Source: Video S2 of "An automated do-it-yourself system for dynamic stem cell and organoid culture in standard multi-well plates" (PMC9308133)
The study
The authors build a low-cost microfluidic system that changes culture medium automatically in ordinary multi-well plates, and use it on mouse embryonic stem cells and on 3D gastruloids, which are aggregates of stem cells that model early mammalian development.

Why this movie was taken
It is part of checking gastruloid culture in hydrogel microwell arrays (wells 3,000 µm wide). One gastruloid is shown, 192 h after aggregation, made from Sox1-GFP:Brachyury-mCherry reporter mouse embryonic stem cells. It was formed in a 96-well plate, moved to a microwell by 25 h, and given the Wnt agonist Chiron (CHIR99021) by hand from 48 to 72 h. The image is transmitted light (DIA) in a single panel; neither reporter is shown. Frames are 500 ms apart; there are 60 frames and no printed clock. Scale bar 250 µm.

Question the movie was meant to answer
What, if anything, changes in a gastruloid of this age over a short recording, and in which part of it?

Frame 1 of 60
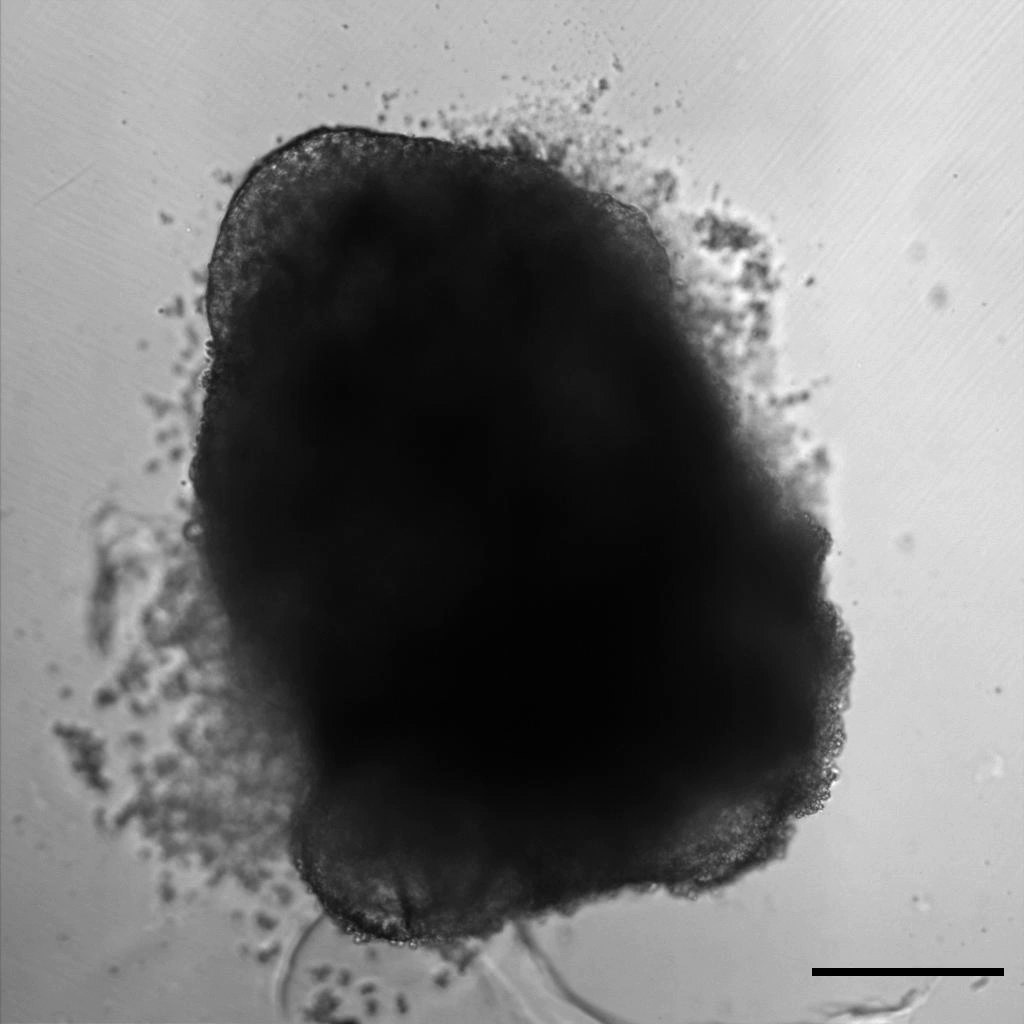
The gastruloid is an aggregate of mouse embryonic stem cells that has had eight days to differentiate and organise itself without an embryo's extraembryonic tissues. In such cultures, the 48-72 h Chiron pulse activates Wnt/β-catenin signalling, promotes Brachyury expression and helps the aggregate break symmetry, after which it elongates and forms derivatives of all three germ layers. Sox1 would mark neural progenitors and Brachyury the primitive-streak-like and tailbud-like cells, but neither reporter is shown, so tissue identities here are inferred.

The tissue is now roughly 1 mm long and thick enough to block most light, so its core is unreadable; darkness alone does not show that it is necrotic. Only the thin margins reveal structure. One end bulges as a rounded lobe with a smooth, continuous border, probably an epithelium-like layer over looser cells, whereas the opposite end and parts of the flanks are rougher, with rounded cells at the surface. Loose cells and fragments surround it, probably shed or dying.

Thirty seconds sampled every 500 ms is too short for growth or elongation, but suits contraction. In other work, gastruloids kept to about 168 h developed beating cardiac-like domains. A single frame cannot show whether this one beats; rhythmic local shortening would be the test.

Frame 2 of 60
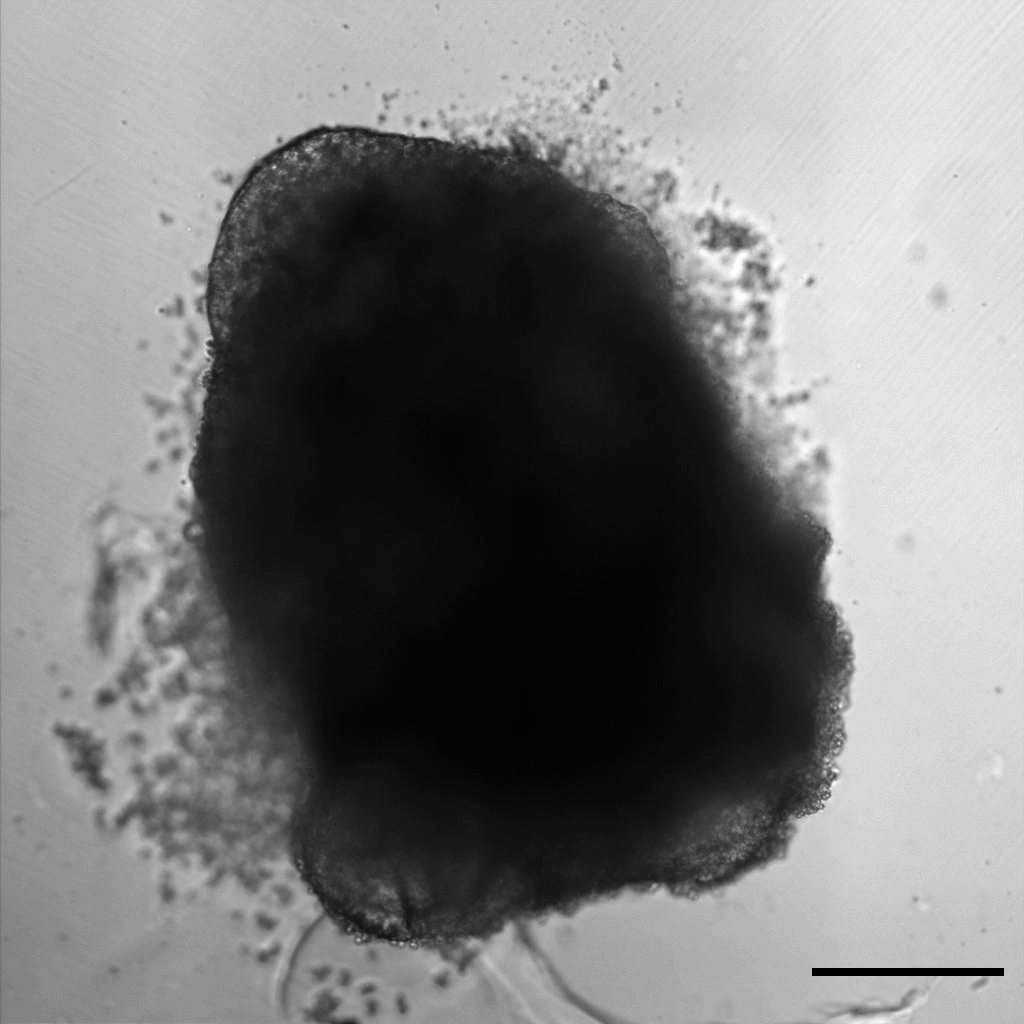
The gastruloid holds its shape over this half second. The smooth border of the rounded lobe, the rougher opposite end and the loose cells around them all keep their positions, and the faint differences in shading within the dense tissue are too small to count as movement. No contraction is visible.

This does not rule out a beating domain. Cardiac-like cells shorten when a calcium rise activates actomyosin, then relax as calcium is cleared, so two samples could both fall in the resting phase or at similar points of a cycle. If beats last about a second or less, as is plausible for immature mouse cardiac cells, sampling every 500 ms would catch only parts of each one. The steady outline and surroundings do give a useful baseline: a later shift confined to one region, with the rest staying still, would point to local force generation rather than drift of the whole aggregate.

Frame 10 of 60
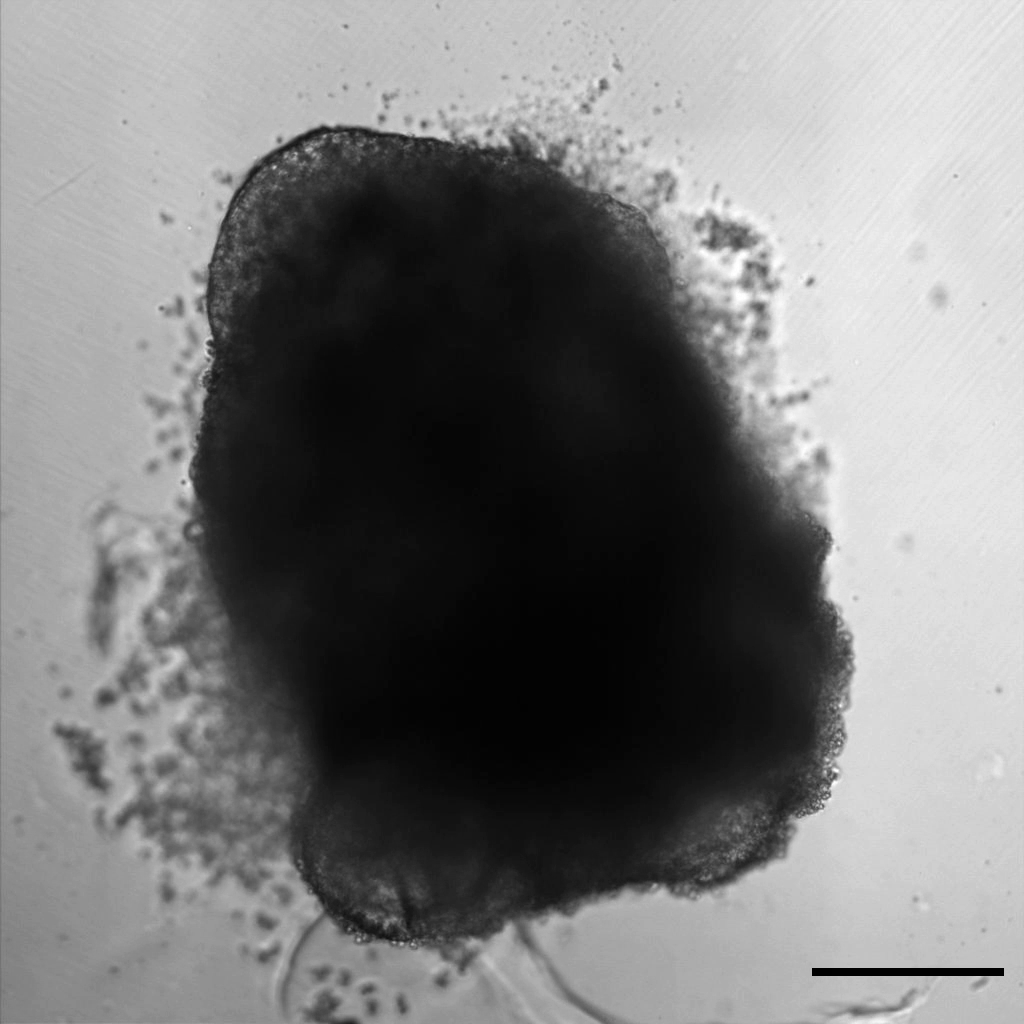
Contractile tissue may already be twitching weakly during these four seconds, although the outline looks still by eye. In every second frame, so about once a second, the border of the smooth lobe shifts inward by roughly half a micrometre while the rough opposite end shifts outward by a similar amount, then both return. The loose cells outside stay fixed to within about a tenth of a micrometre, so stage drift cannot explain it.

Movement this small is near the limit of what the recording resolves, so its cause is uncertain. Its repeat and its confinement to the tissue suggest rhythmic force, probably from a beating domain inside the aggregate. With brief twitches, each of these frames may catch only the start or the tail of one, so the true shortening could be larger than it appears; weak contraction, or stiff tissue damping a deep one, would look the same. In mouse embryos the first heart contractions run at about 30 per minute and rise to about 60 (PMC5059139), so a rate near one per second would be plausible for young cardiac cells.

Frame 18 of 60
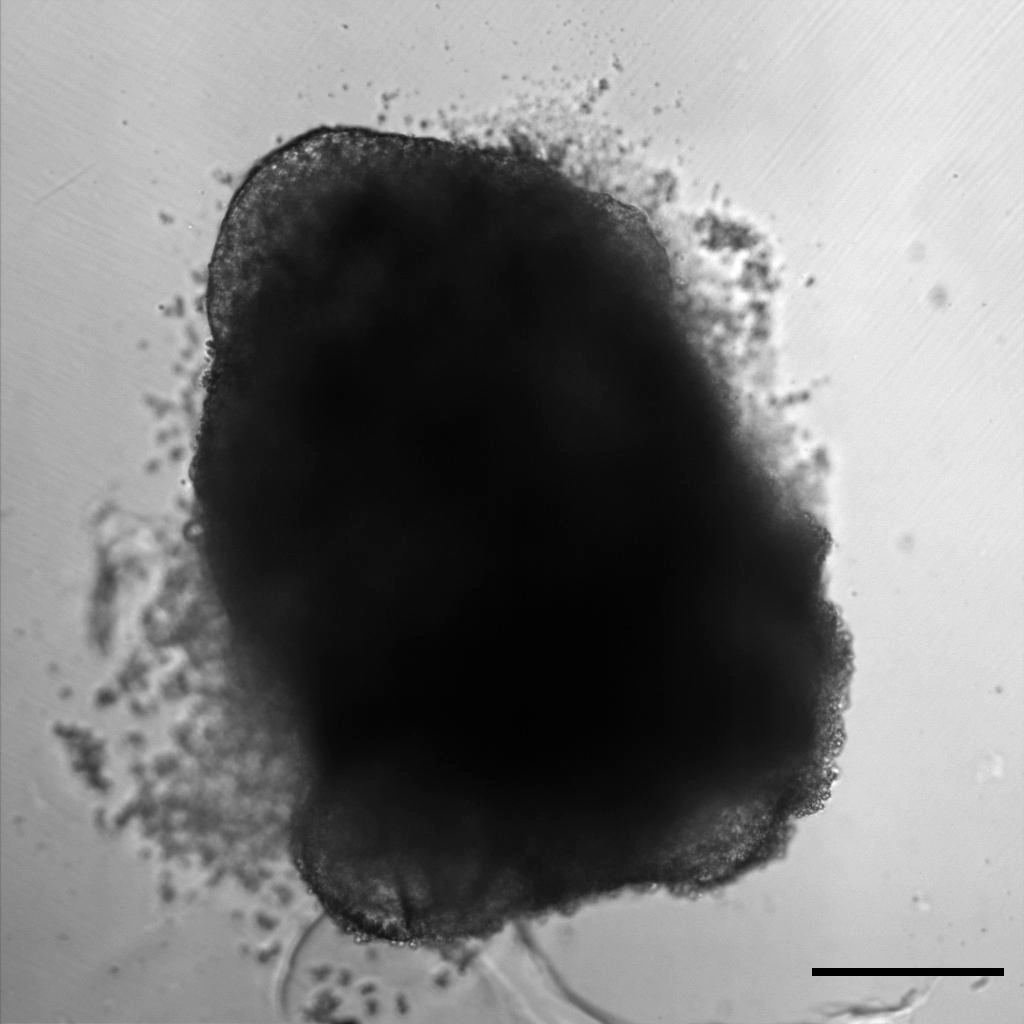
The gastruloid now contracts clearly, at 8 s, one sample before this interval ends. Within half a second the smooth border of the lobed end moves inward by about 2-3 µm, and the thin-walled bulge on the neighbouring flank is drawn toward the lobe by up to about 5 µm. Half a second later both are back at their resting lines. The loose cells outside do not move, so this is force made by the tissue rather than drift.

A complete pull and return in under a second fits calcium-triggered actomyosin shortening in many coupled cells, probably a cardiac-like domain in the dense tissue between lobe and bulge; growth and cell rearrangement are far too slow. The rough opposite end shifts about 1.5-2 µm outward at the same moment, as if the contraction pushes incompressible tissue lengthways or rocks the aggregate on its support. Before this, the margins made only sub-micrometre shifts. Whether the cells now pull harder, or sampling has simply caught a beat nearer its peak, cannot be told from one twitch.

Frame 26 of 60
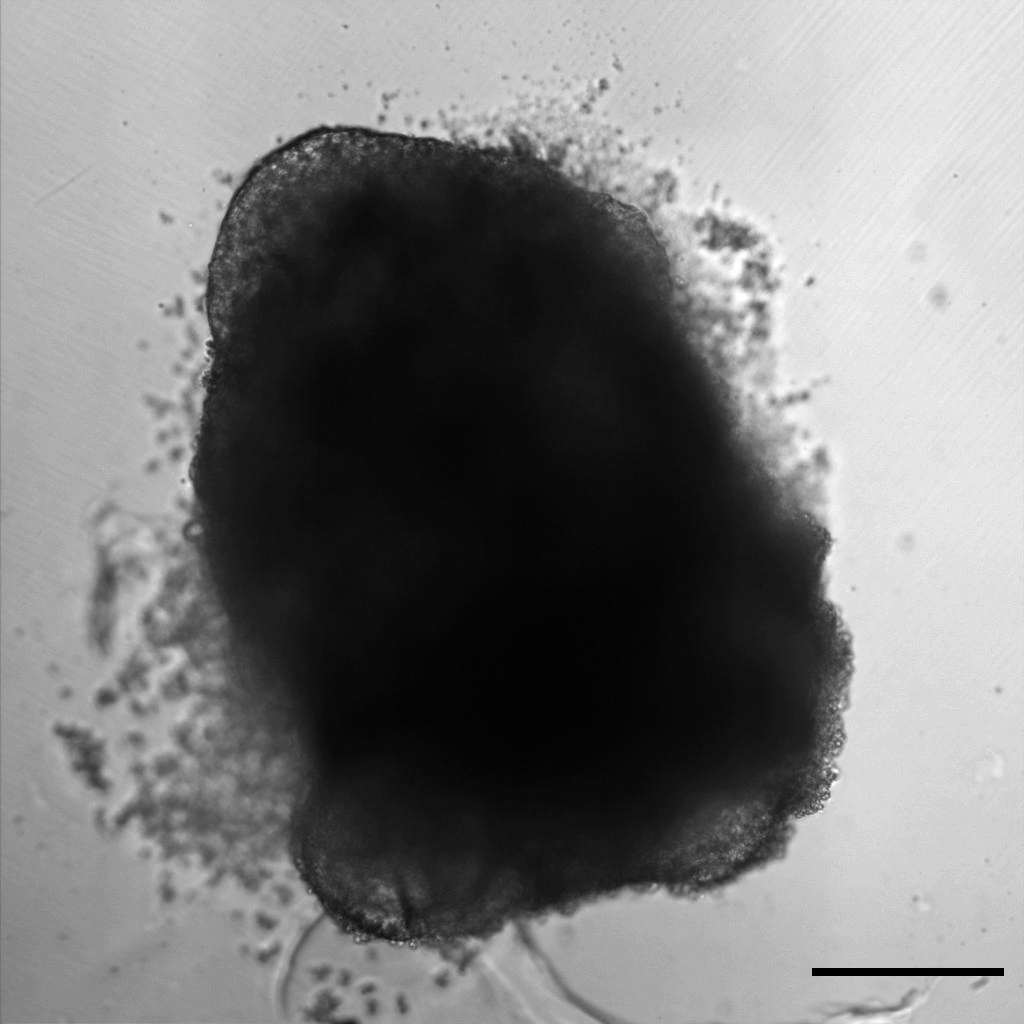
The contractile tissue beats rhythmically through these four seconds, about once a second. At 9, 10, 11 and 12 s the border of the lobed end is pulled inward by about 1-1.5 µm and the thin-walled bulge on the neighbouring flank is drawn toward the lobe by up to about 3 µm; in each half second between, both lie at rest. The rough opposite end shifts outward by about a micrometre with every beat, while the loose cells outside stay still.

With the stronger twitch at 8 s this makes five contractions spaced one second apart, each with the same pattern of movement. Such repetition implies a pacemaker that triggers the same coupled cells each time, and strengthens the reading of a cardiac-like domain lying between the lobe and the bulge. A rate near 60 per minute resembles that of the early mouse heart soon after its first beats (PMC5059139). Two samples a second are only just enough to follow such a rhythm, so the small size of these pulls may reflect the moment sampled rather than weak cells.

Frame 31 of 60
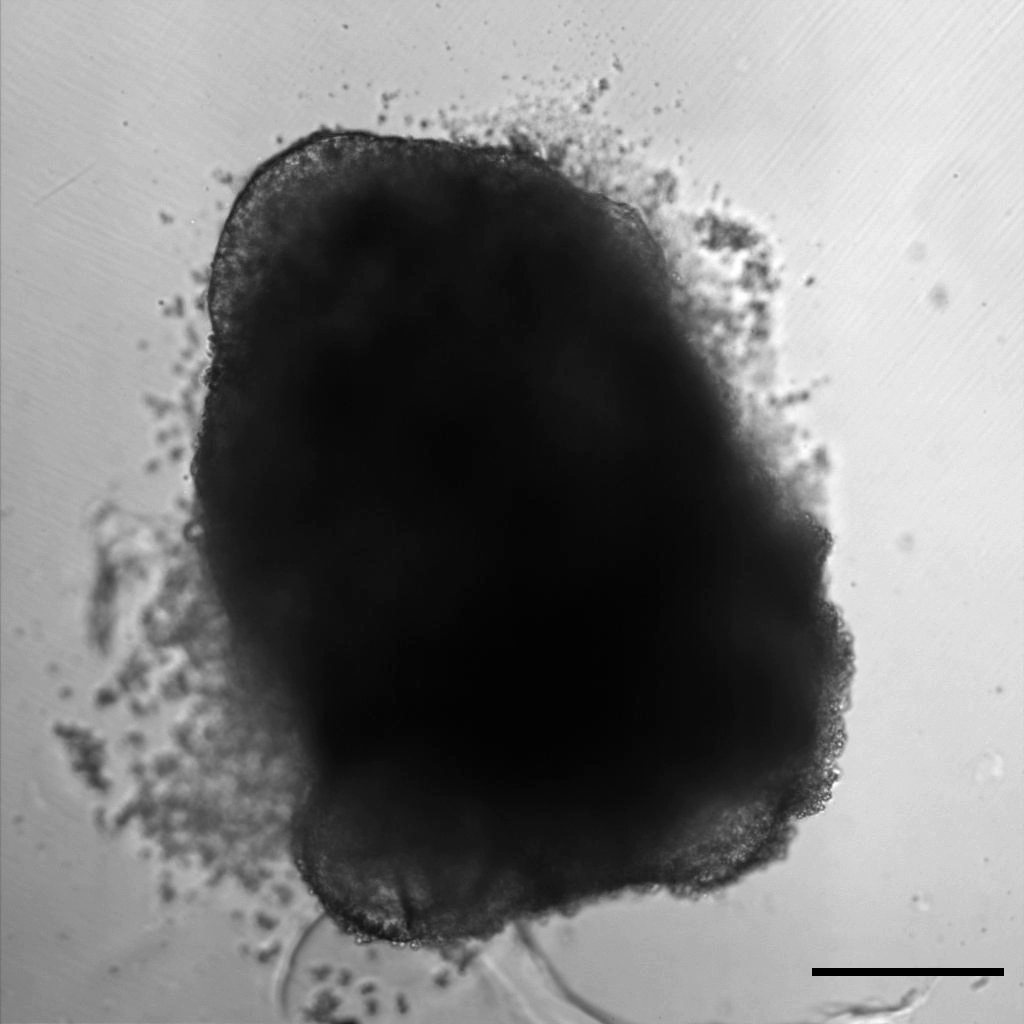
The lobed end now contracts more strongly than in any earlier beat. For two seconds its border barely moves, then within a single half-second step the smooth margin of the lobe is pulled inward by about 4-6 µm. The tissue just inside it converges on a spot beneath the lobe, and the thin-walled bulge on the neighbouring flank is drawn in with it. Loose cells just outside stay in place, so drift or medium flow cannot explain the shift. The rough opposite end moves about 1.5-2 µm outward, as in earlier beats, so the force generated at one end is felt through the whole aggregate.

Such speed fits calcium-triggered shortening of muscle-like, probably cardiac-like cells. The pull is now centred deeper in the lobe than in the beats at 8-12 s, which were centred between lobe and bulge. Either a different group of cells leads this beat or the frame catches an earlier stage of the same contraction. The near-stillness from 12.5 to 14.5 s breaks the once-a-second pattern: the domain may have paused, or beats may have fallen between samples.

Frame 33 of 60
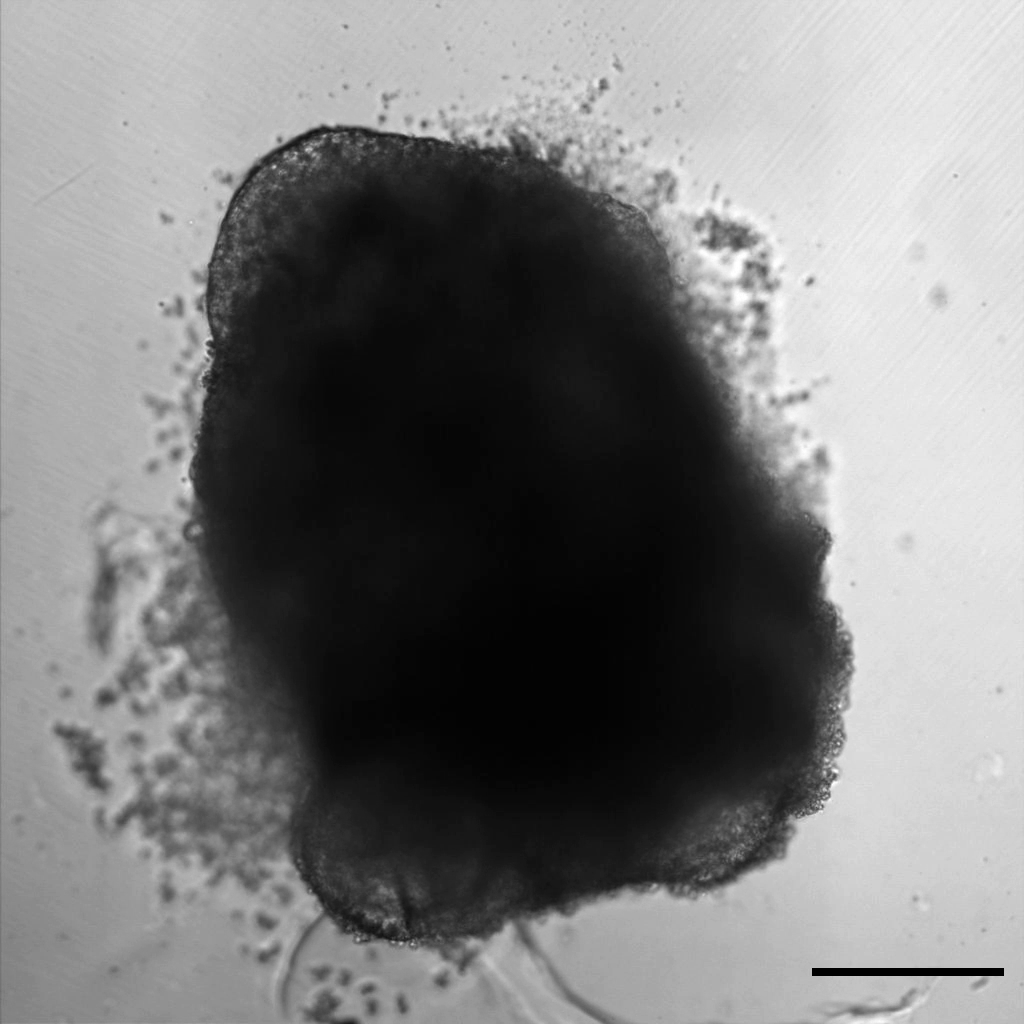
The contraction moves across the lobed end as it relaxes. Half a second after the strong pull, the lobe's smooth border has already recovered most of the way, from about 4-6 µm to about 1.5 µm, yet the thin-walled bulge on the neighbouring flank is still drawn in and the rough opposite end is still pushed about 2 µm outward. By the next half second all three are back at rest, while the loose cells outside never moved.

The centre of the pull therefore passes from beneath the lobe toward the bulge within one twitch. That fits excitation spreading from cell to cell through coupled muscle-like cells, those reached first relaxing first; slower recoil on the bulge side is another possibility. In this later stage the movement matches the beats seen at 8-12 s, so those frames probably caught the same kind of contraction late in its course. The twitch lasts between about 0.5 and 1.5 s. In cardiac cells relaxation follows when calcium is pumped back into stores and out of the cell, which probably happens here and lets the stretched tissue spring back.

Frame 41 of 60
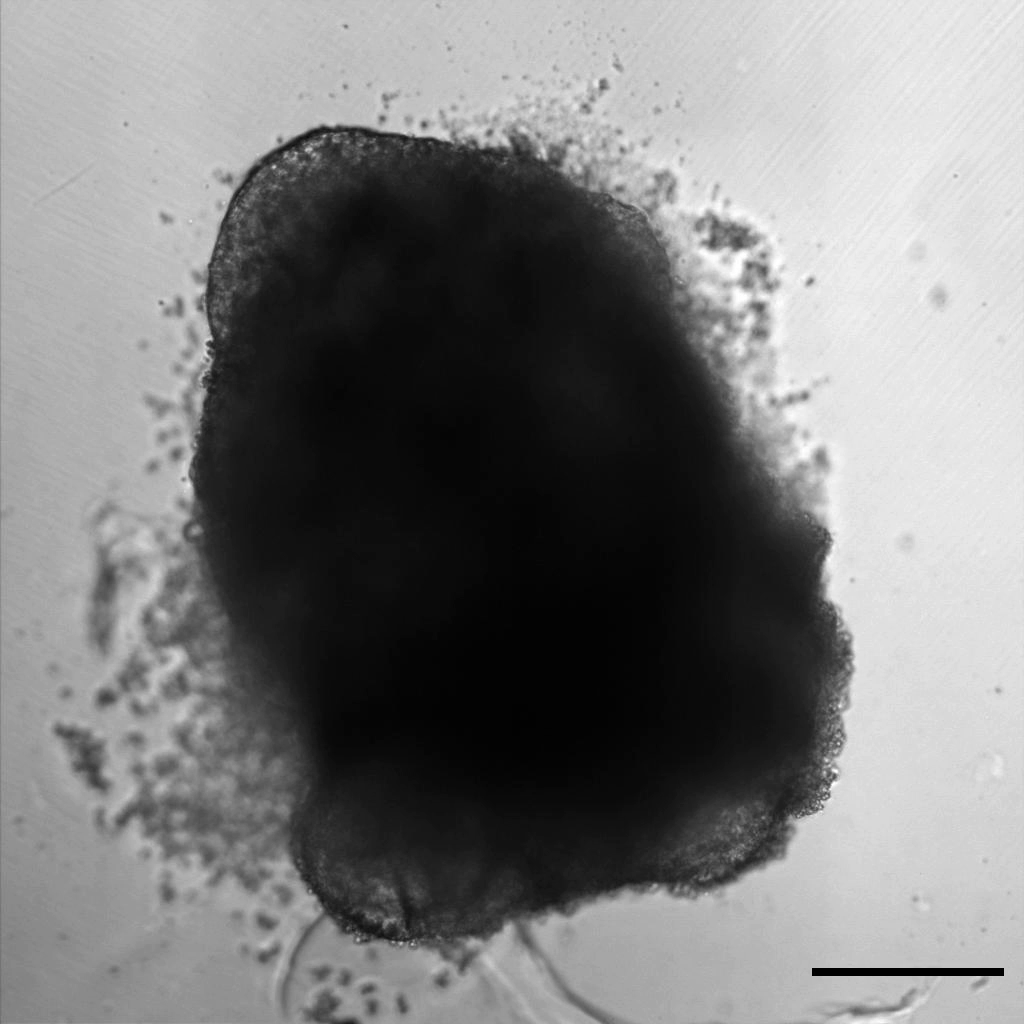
The contractile tissue at the lobed end moves only weakly in these four seconds, and no strong twitch is caught. The clearest displacement comes at 18.5 s, when the lobe's border and the neighbouring bulge shift by somewhat under a micrometre in the same pattern as the late stage of earlier beats, then return within half a second. Otherwise the margin keeps the line it regained on relaxing, so the strong pull left no resolvable lasting deformation and the outer layer behaved elastically.

Weak movement does not show that the domain has stopped. A contraction that is over in less than a second can fall mostly between samples taken every half second, leaving only its tail in a frame, and the pattern at 18.5 s is what such a tail should look like. Alternatively the trigger now comes less often, or excitation reaches too few coupled cells to move the margin far. Calcium imaging at a higher frame rate would separate these.

